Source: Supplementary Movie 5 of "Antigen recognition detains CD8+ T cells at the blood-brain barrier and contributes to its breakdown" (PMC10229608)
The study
The authors use cultured primary mouse brain microvascular endothelial cells (pMBMECs) as a model of the blood-brain barrier, and live mice, to test how antigen presentation by the endothelium affects CD8+ T cells and the barrier.

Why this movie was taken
It compares T cells with and without the cytotoxic granule protein granzyme B. In vitro activated OT-I CD8+ T cells, whose receptor recognises the ovalbumin peptide SIINFEKL, were superfused over TNF-α/IFN-γ-stimulated pMBMECs from VE-cadherin-GFP mice in a flow chamber. Rows, top to bottom: OT-I, no peptide; OT-I, SIINFEKL-pulsed endothelium; OT-I granzyme B-/-, no peptide; OT-I granzyme B-/-, SIINFEKL-pulsed. Left column: phase contrast (P/C, grey) merged with VE-cadherin-GFP (green, endothelial adherens junctions); right column: GFP alone. T cells carry no stated fluorescent label. A yellow circle, if present, was added by the authors. The protocol uses low shear for 5 min, then physiological shear (1.5 dyn/cm²). The printed clock runs from 00:05:00 to 00:55:00 (read as h:min:s); the methods give one image every 10 s. Scale bars 20 µm.

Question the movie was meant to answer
How do the T cells and the endothelial junctions and monolayer behave over time, and does this differ with peptide or with T cell granzyme B?

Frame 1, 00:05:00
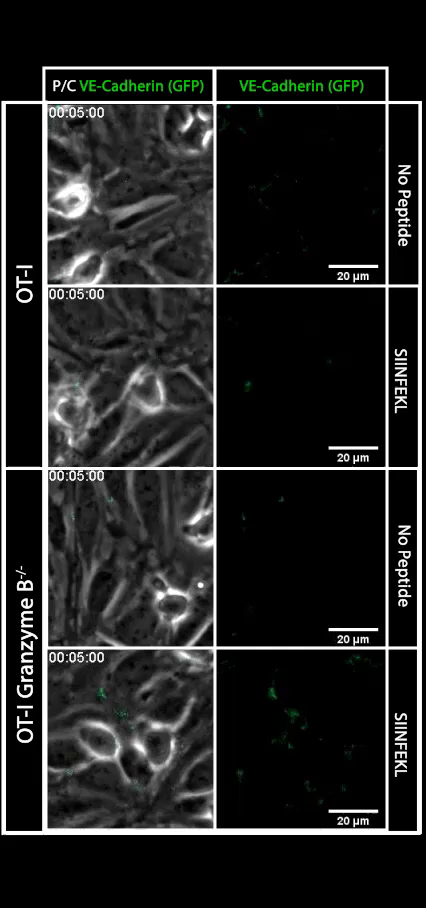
The brain endothelial monolayer is still largely covering the field in all four conditions, with phase-bright, ring-like cells about 15 µm across on or among its flat, elongated cells. Most of these are probably arrested OT-I T cells, but without a T cell label some could be raised endothelial cell bodies.

VE-cadherin binds neighbouring endothelial cells together at adherens junctions and helps seal the barrier. Here its GFP signal appears only as sparse, broken patches, somewhat more plentiful in the granzyme B-/- SIINFEKL field. Cytokine stimulation may have remodelled the junctions, but weak GFP detection could look the same, so the patches alone do not show open gaps.

From other work, TNF-α and IFN-γ raise endothelial ICAM-1, VCAM-1 and MHC class I. Activated T cells arrest through integrins, then polarise, crawl and may cross the layer. If MHC class I displays SIINFEKL, the OT-I receptor should add a stop signal and can trigger release of perforin and granzymes; granzyme B activates caspases in the target. The knockout rows ask whether any endothelial injury needs that protease.

The clock marks the planned switch to physiological shear. No field shows clear endothelial rounding or detachment attributable to peptide, so this serves as the baseline.

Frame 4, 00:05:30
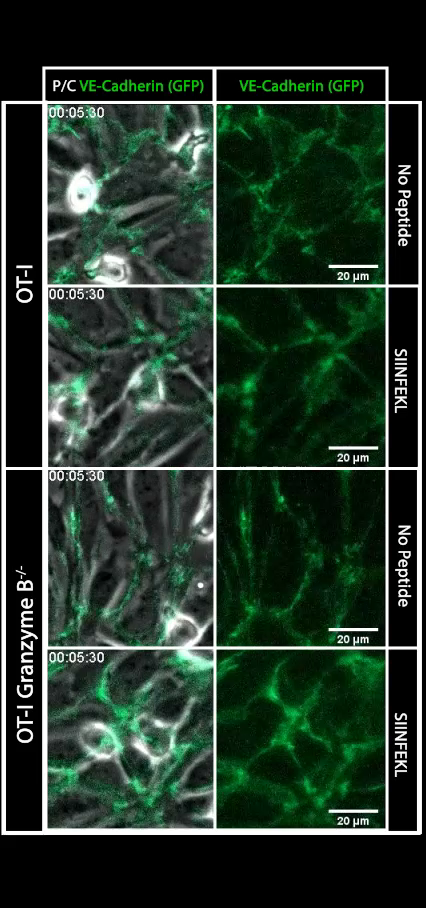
Antigen may already be holding T cells in place. Without peptide, a wild-type and a granzyme B-/- cell each crawl roughly 10 µm in 30 s, changing shape in successive steps while the nearby endothelium stays put. On SIINFEKL-pulsed endothelium, the ring-like cells alter their outlines but keep their positions whether or not granzyme B is present. This fits a receptor-driven stop signal that does not need the protease, though so few cells over half a minute only hint at it. The crawling cells are now more securely identified as T cells.

VE-cadherin-GFP now outlines a branching network in all four fields, often thickened where several endothelial cells meet. Endothelial cells could not build this in seconds, so the sudden appearance is almost certainly a detection or display change. That corrects my earlier idea that cytokine remodelling might explain the sparse patches: the junctions were largely present but not displayed. No new gap or endothelial rounding is evident.

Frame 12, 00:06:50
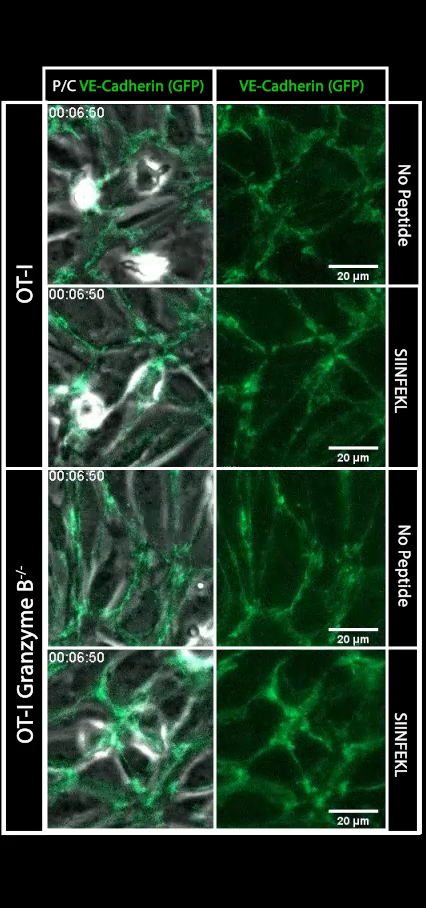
Without peptide, polarised T cells keep patrolling the endothelium. One wild-type cell crawls about 15–20 µm in 80 s, its dark, flattened body leading and a small knob, probably the uropod, trailing. A second moves about 10 µm, and the granzyme B-/- cell crawls toward the edge of its field. Actin-driven protrusion and integrin turnover probably power this movement.

The stop-signal reading now looks weaker: a third wild-type cell stays put without peptide, while one on SIINFEKL-pulsed endothelium shifts several micrometres before settling and becoming rounder and brighter. Antigen may still shorten crawling, but it is neither necessary for arrest nor an immediate brake.

On SIINFEKL, the two granzyme B-/- ring-like cells hold position; the left one's bright rim fades and breaks up. It may be flattening or starting to slip beneath the endothelium, but crossing is not shown.

VE-cadherin junctions keep their layout in every condition, so T cell crawling and contact are not yet visibly opening them.

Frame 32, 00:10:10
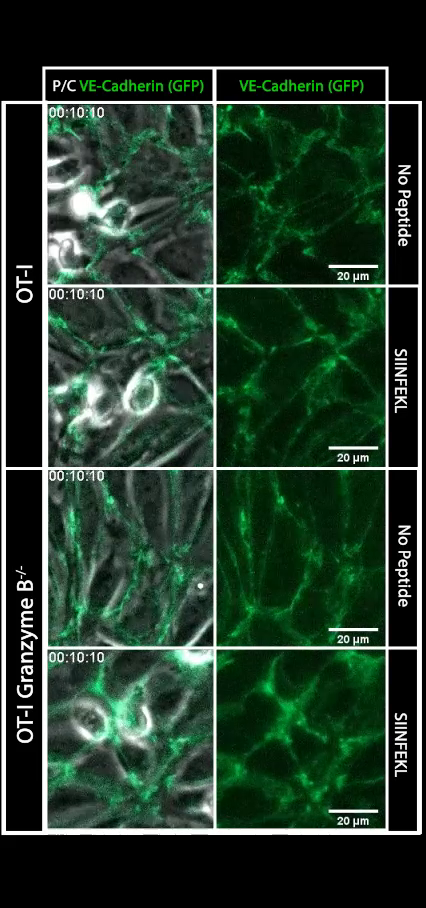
Over these 200 s, antigen seems to confine T cells more than stop them moving. Without peptide, one wild-type T cell crawls about 25–30 µm and leaves the field within two minutes. Another reaches the stationary bright cell, and a flattened cell, possibly the same one, later emerges on its other side while newcomers enter. The granzyme B-/- cell also leaves.

On SIINFEKL-pulsed endothelium, both genotypes stay within several micrometres while reshaping. One wild-type cell draws in its stretched end and rounds up; its neighbour loses its bright halo and probably flattens against the endothelium. This strengthens the antigen-restraint reading, without granzyme B being needed, although the still cell without peptide remains an exception.

The left granzyme B-/- cell regains a complete bright rim, weakening my suggestion that it was crossing. VE-cadherin keeps its junctional layout in all fields; the slightly broader granzyme B-/- SIINFEKL signal could reflect focus. No endothelial injury is visible yet.

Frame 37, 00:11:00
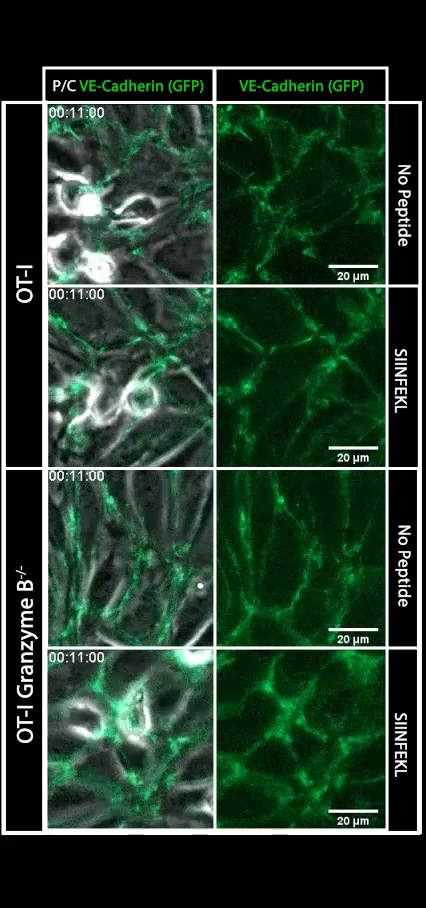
Without peptide, the wild-type T cells keep crawling by repeatedly reshaping. The flattened cell beyond the bright, nearly stationary one advances about 10 µm in 50 s and draws out into a dark spindle, as expected if actin pushes the front while the rear is hauled in. Another first stretches forward, then gathers into a compact, phase-bright body, with a second cell close behind. It has probably contracted and become taller, but it stays attached. A third crawls up against the stationary cell, which shifts only a few micrometres.

On SIINFEKL-pulsed endothelium, both genotypes reshape almost in place. One wild-type cell rounds further, while the left granzyme B-/- cell's rim opens again and its neighbour lengthens. This reversible rim is better read as probing or changing contact than as progressive crossing. Restraint still appears independent of granzyme B, although the granzyme B-/- no-peptide field now lacks a crawling T cell for comparison.

VE-cadherin junctions hold their layout, so neither crawling nor sustained antigen contact has visibly opened them.

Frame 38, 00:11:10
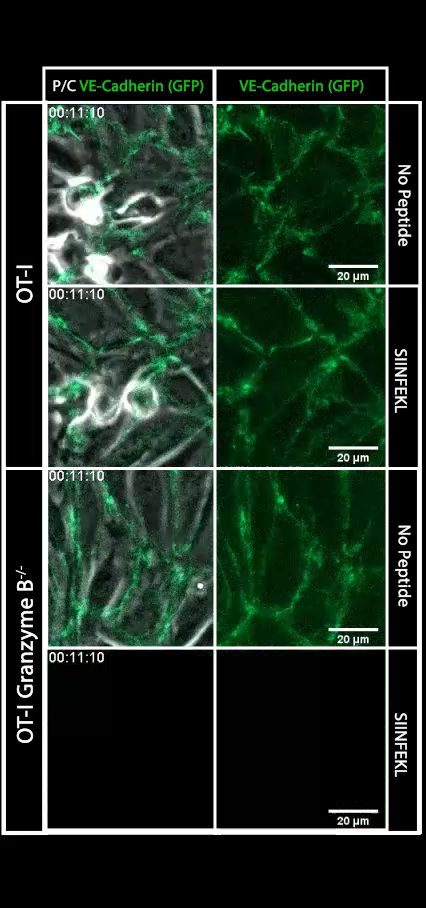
Ten seconds bring only small shape changes in the three fields that can still be read. Without peptide, the wild-type T cells keep remodelling: the dark spindle holds its place with more sharply drawn ends, and the bright cell pressed against the stationary one spreads slightly along it. This is probably actin-driven probing between crawling steps. On SIINFEKL-pulsed endothelium, the two wild-type T cells stay side by side with only slight rim changes, as expected if antigen restrains them, but ten seconds is too short to test that. VE-cadherin junctions keep their layout in all three fields, and the granzyme B-/- no-peptide endothelium is unchanged.

The granzyme B-/- SIINFEKL field is blank in both phase contrast and GFP. Cell death or junction loss could not erase every cell at once, so this is missing image data. The comparison that tests the need for granzyme B is interrupted here, with T cells restrained and junctions intact when last seen.

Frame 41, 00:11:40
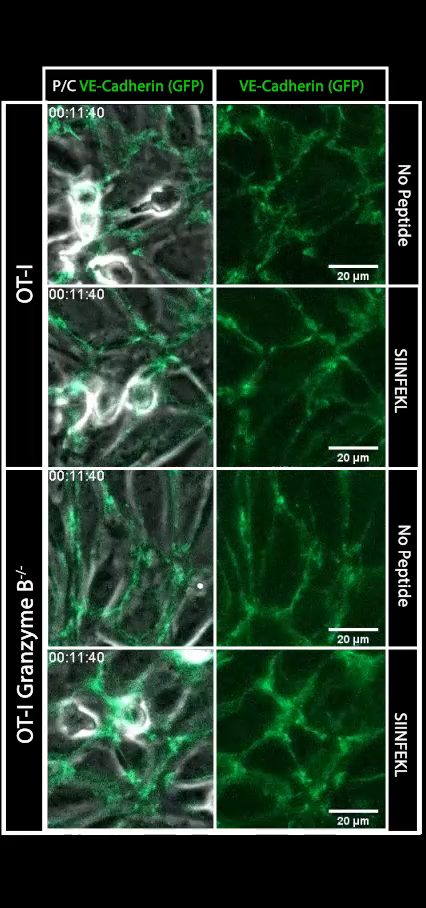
Antigen still appears to hold granzyme B-/- T cells in place: when their SIINFEKL field returns, both ring-like cells lie about where they were before the missing frames, the left one with an uneven rim and the right one over a thick VE-cadherin junction. The junction network is also unchanged, confirming that the blank was a recording gap and not injury. The bright body cut off by the field's edge was already there before the gap and coincides with strong VE-cadherin-GFP, so it is probably a raised endothelial region, perhaps with a T cell on it, and not a new arrival.

Without peptide, the wild-type spindle-shaped T cell repolarises within 30 s. Its body gathers into a rounded front that shifts several micrometres while a dark, narrow tail trails behind, probably a uropod still stuck to the endothelium as actomyosin pulls the rear in. The cell below loses its brightness and spreads into a broad ring, so it is probably flattening to crawl.

On SIINFEKL, the wild-type pair only reshapes in place. Junctions remain continuous beside T cells of either genotype.

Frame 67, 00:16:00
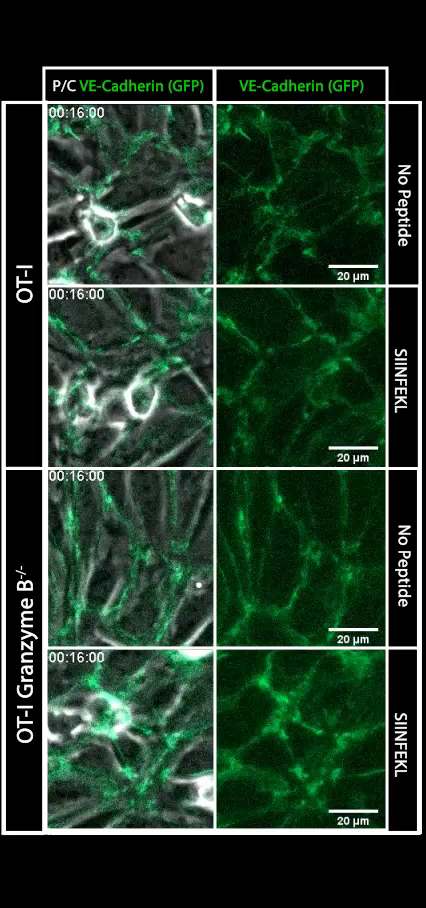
Antigen-engaged T cells of both genotypes are now flattening where they stand. On SIINFEKL-pulsed endothelium, the right-hand wild-type cell briefly draws out a tail, pulls it in, then widens into a thin-rimmed oval with a dark centre, while its neighbours' rims dim and break up. The right granzyme B-/- cell also loses most of its halo over the VE-cadherin junction, and the left one stretches and fragments its outline. Spreading would enlarge contact with the peptide-presenting surface; movement beneath the endothelium could look similar, so crossing remains unproven.

Without peptide, the wild-type crawler reaches the edge of its field, thins, rounds up, then turns back and lingers there. The stationary cell and its partner crowd together before one spreads into a broad ring and the other dwindles to a small knob. Spreading is therefore not peptide-specific, and restraint is the firmer contrast.

VE-cadherin junctions keep their layout. Their grainier signal in all four fields points to detection, possibly bleaching, more than to junction loss, and no endothelial cell has clearly rounded.

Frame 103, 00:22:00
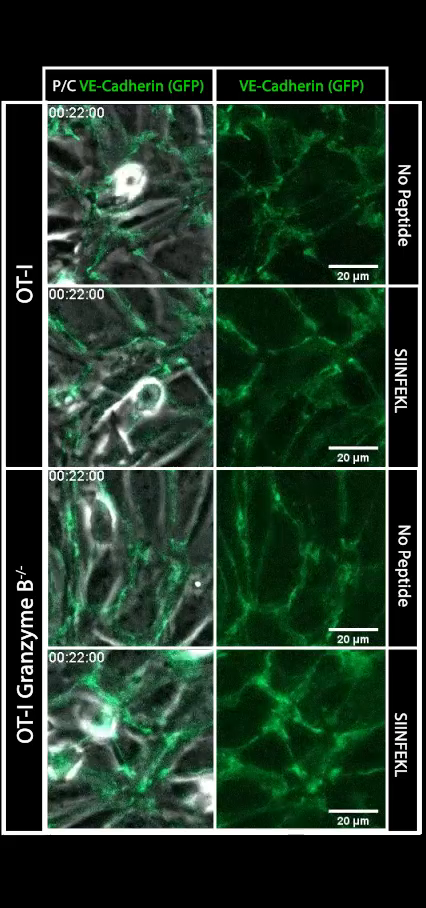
On SIINFEKL-pulsed endothelium facing wild-type T cells, the first possible sign of endothelial injury appears, and it comes as a burst. Where the left-hand T cells lost their rims, dark, vesicle-like spots and streaks roughen a patch of the layer from about 17:00 and are most extensive near 18:40–19:00. Most shrink by 19:30, leaving one irregular dark area that fades by about 20:30; at 22:00 the patch is only finely uneven. This could be blebbing of an endothelial cell hit by cytotoxic granules, followed by partial recovery, but phase-dark T cells slipping underneath could look similar. The right-hand T cell stretches and rounds close by, while a second thin-rimmed cell beside it, probably another T cell, elongates to roughly 20 µm by 19:30 and moves away toward the field edge, so antigen does not hold every wild-type cell.

No comparable granular patch appears with granzyme B-/- cells on SIINFEKL, which reshape near the same junctions. That hints at a protease requirement, from one field each.

Without peptide, the long-stationary wild-type site empties after cells crowd and crawl off, strengthening antigen restraint. A granzyme B-/- cell also enters and crawls about 10 µm in two minutes, so it remains motile. VE-cadherin junctions largely persist, even around the granular patch.

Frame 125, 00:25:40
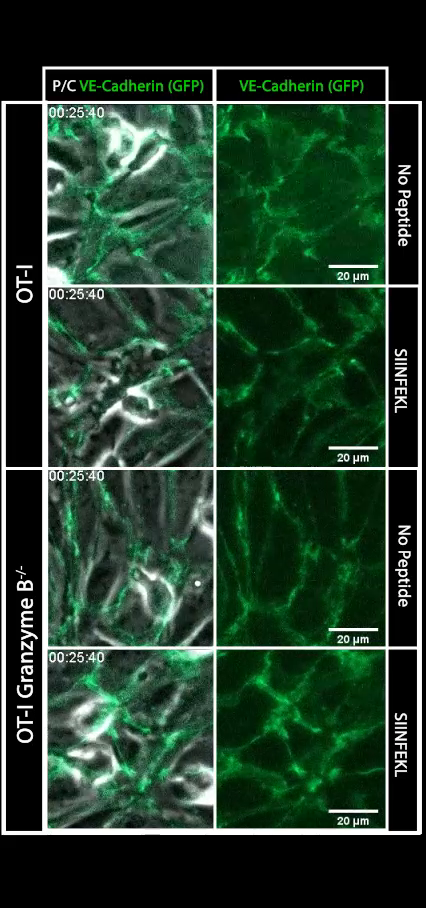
The wild-type T cell/SIINFEKL endothelial injury returns in a second wave. After two quiet minutes, dark, vesicle-like bodies with bright edges spread through the patch again from about 24:00–24:30, and by 25:40 they reach toward the remaining T cell, which shifts only a few micrometres and flattens against it. A faint VE-cadherin-GFP haze also builds over the patch itself, as if this endothelial cell were thickening or taking junction protein inside. Recurrence fits a cell that blebs, partly recovers and is damaged again, probably by repeated perforin/granzyme attack, though T cells moving underneath could add to it and death is not directly reported. VE-cadherin still borders the patch, so the neighbours have not clearly separated.

Granzyme B-/- T cells on SIINFEKL produce no such patch. One stays put while another moves about 10 µm in from the field edge and settles beside it, so antigen restraint is not absolute.

Without peptide, the granzyme B-/- T cell crawls some 35–40 µm, crossing over a VE-cadherin junction without visibly disrupting it, so losing the protease does not prevent crawling. The wild-type cell spreads, elongates into a spindle and meets newcomers; the diffuse rise in GFP there at the end is probably background.

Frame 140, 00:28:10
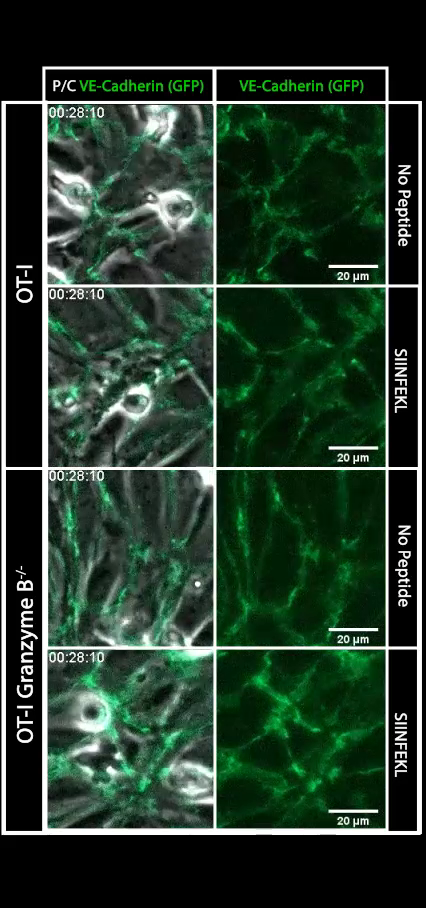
On SIINFEKL-pulsed endothelium facing wild-type T cells, the injured patch is changing from coarse to fine. Its large dark, vesicle-like bodies shrink or disappear, leaving a finely granular, flatter area, as if an endothelial cell's blebs were collapsing or being lost. The adjacent T cell has a second ring-like lobe or body beside it from 26:30, which fades as the T cell rounds up in place. VE-cadherin still borders the patch, so no gap is evident.

With granzyme B-/- T cells on SIINFEKL, the upper cell becomes a compact, bright-rimmed ring. The cell below it loses its halo within about two minutes, becoming dark with bright fragments. Bright-to-dark conversion is a classic sign of diapedesis, but flattening or early endothelial damage would look similar; junctions there hold.

Without peptide, wild-type T cells part; one crawls roughly 25–30 µm, trailing a small knob, while another enters. The granzyme B-/- cell crawls to the field edge, drawing out a tail. The wild-type field's diffuse GFP rise is gone by 26:00, confirming it as background.

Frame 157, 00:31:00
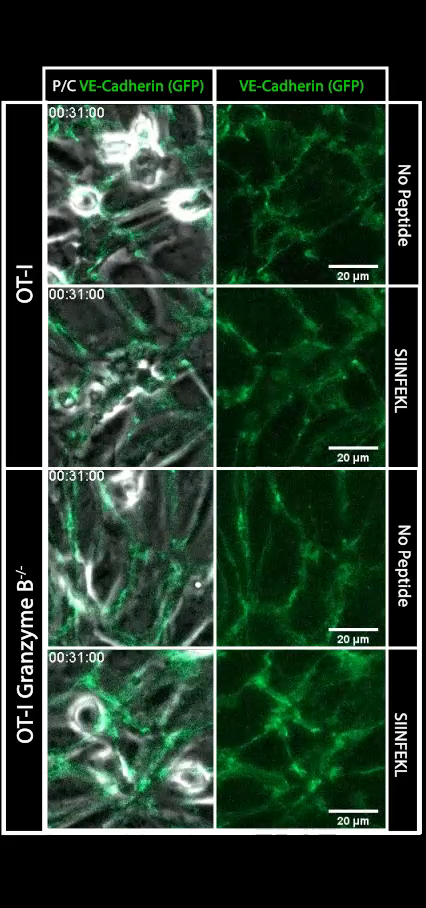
On SIINFEKL-pulsed endothelium, the last clearly visible wild-type T cell now loses its phase-bright halo beside the injured patch. Its ring collapses within about a minute into a dark outline with bright fragments, and it does not recover. It has probably flattened or slipped beneath the endothelium, perhaps through the damaged cell, although its own breakdown is possible. VE-cadherin still borders the patch.

The granzyme B-/- T cell that darkened earlier stays dark, its bright fragments thinning to a streak along a junction. Its two neighbours remain round with little displacement. No coarse blebbing develops there, so halo loss seems not to need granzyme B, whereas the endothelial injury may.

Without peptide, one granzyme B-/- T cell crawls roughly 30 µm across the field while another returns from the edge and thins. Two wild-type cells contract into bright rings, one later stretching at the edge; newcomers spread in above them. Motility therefore remains intact without the protease, and junctions hold in all fields.

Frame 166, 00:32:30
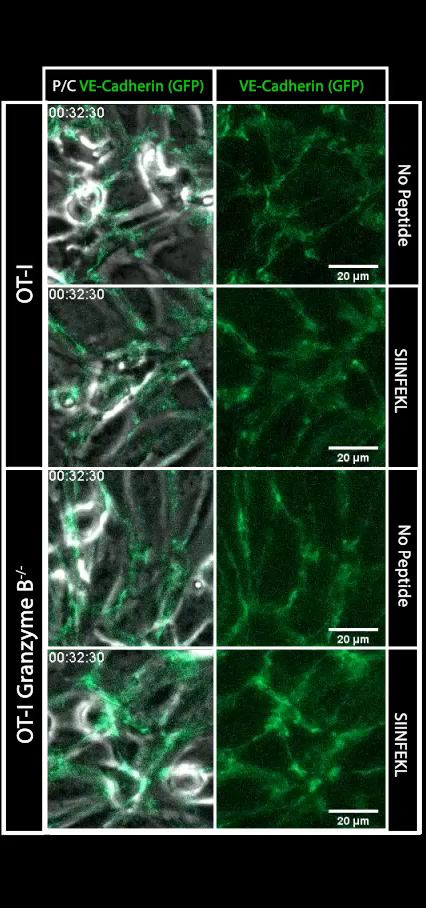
Without antigen, T cells of both genotypes keep switching between contracted and spread crawling states. The granzyme B-/- cell at the field edge travels roughly 20 µm in 90 s, flattening into a thin-rimmed ring beside a VE-cadherin junction that keeps its layout. The wild-type cluster breaks up: one cell spreads and darkens, another stretches into a long spindle, and the compact ring below pushes out a dark lobe. This fits actin-driven protrusion, with integrin contacts made and released. The bright cell at the edge mostly leaves.

On SIINFEKL, the wild-type cell that lost its halo has not regained it in about three minutes. Its bright fragments only rearrange beside the granular patch, so crossing, flattening and breakdown remain indistinguishable. The two rounded granzyme B-/- cells hold position while their rims dim, probably flattening. The streak below them becomes a branched bright outline around a dark area, perhaps the darkened T cell spreading on or beneath the endothelium. No coarse blebbing appears there, and junctions persist in every field.

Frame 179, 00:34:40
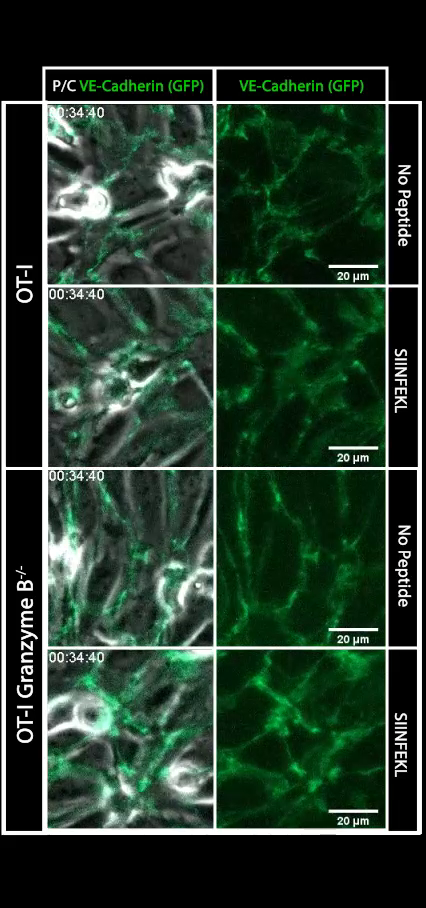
Without antigen, T cells of both genotypes keep crawling by repolarising. The wild-type ring first divides into two lobes at 33:40, then draws out within 20 s into a bright, rounded front with a long tail. This is probably one cell polarising, with actomyosin squeezing its rear, though two overlapping cells remain possible. A granzyme B-/- T cell enters and crawls about 20 µm along a VE-cadherin junction to meet the cell at the edge, leaving the junction's layout unchanged; another contracts and retreats to the opposite edge.

On SIINFEKL, the granzyme B-/- cell that lost its halo opens into a ring by 32:50, then narrows to a streak by 33:40. Such reversible shape change suggests a living cell reshaping on or beneath the endothelium rather than debris. The rounded cells stay put, one now joined by a cell stretching in from the edge.

The wild-type injured patch begins to draw in: its bright fragments rearrange around a dark area and the long bright edge shortens, consistent with retraction. Its junctions now respond. The VE-cadherin strand along its far border loses more than half its contrast at one corner while the adjoining strand between two neighbours stays strong, so bleaching cannot explain it, and VE-cadherin-GFP collects as a loose haze over the patch. The rest of the border remains linked.

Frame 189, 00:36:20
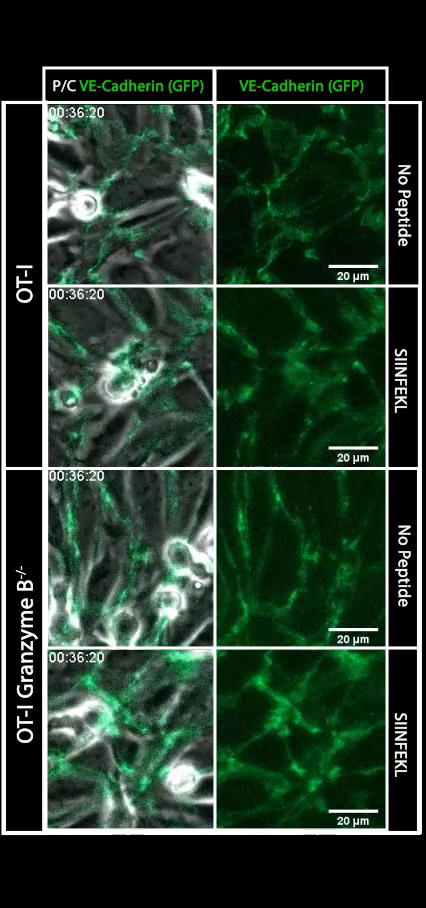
On SIINFEKL-pulsed endothelium facing wild-type T cells, the injured patch becomes active again. From about 35:00 its scattered bright fragments gather into a thick-rimmed, rounded body; a second dark, bright-rimmed lobe swells beside it at 35:40 and shrinks within a minute, leaving dark, bead-like vesicles along the side by 36:20. The damaged endothelial cell may be contracting and blebbing anew, or the T cell that lost its halo may be rounding up again. VE-cadherin-GFP becomes more concentrated beside this body, as expected if a retracting cell draws its junction protein inward. The strand on its far border is now thin and pulled straight, and stays faint at the corner that weakened earlier, while the neighbours' own junctions stay strong: the attachment is giving way but not yet lost.

Granzyme B-/- T cells on SIINFEKL still cause no coarse blebbing. One contracts into a compact bright ring in place; the upper one keeps its ring until about 36:00, then its outline breaks up, probably from flattening.

Without peptide, motility continues. A granzyme B-/- cell rounds up over a persistent junction while others crawl in or along the field edge. One wild-type cell loses its tail and becomes a compact ring; the other moves to the edge.

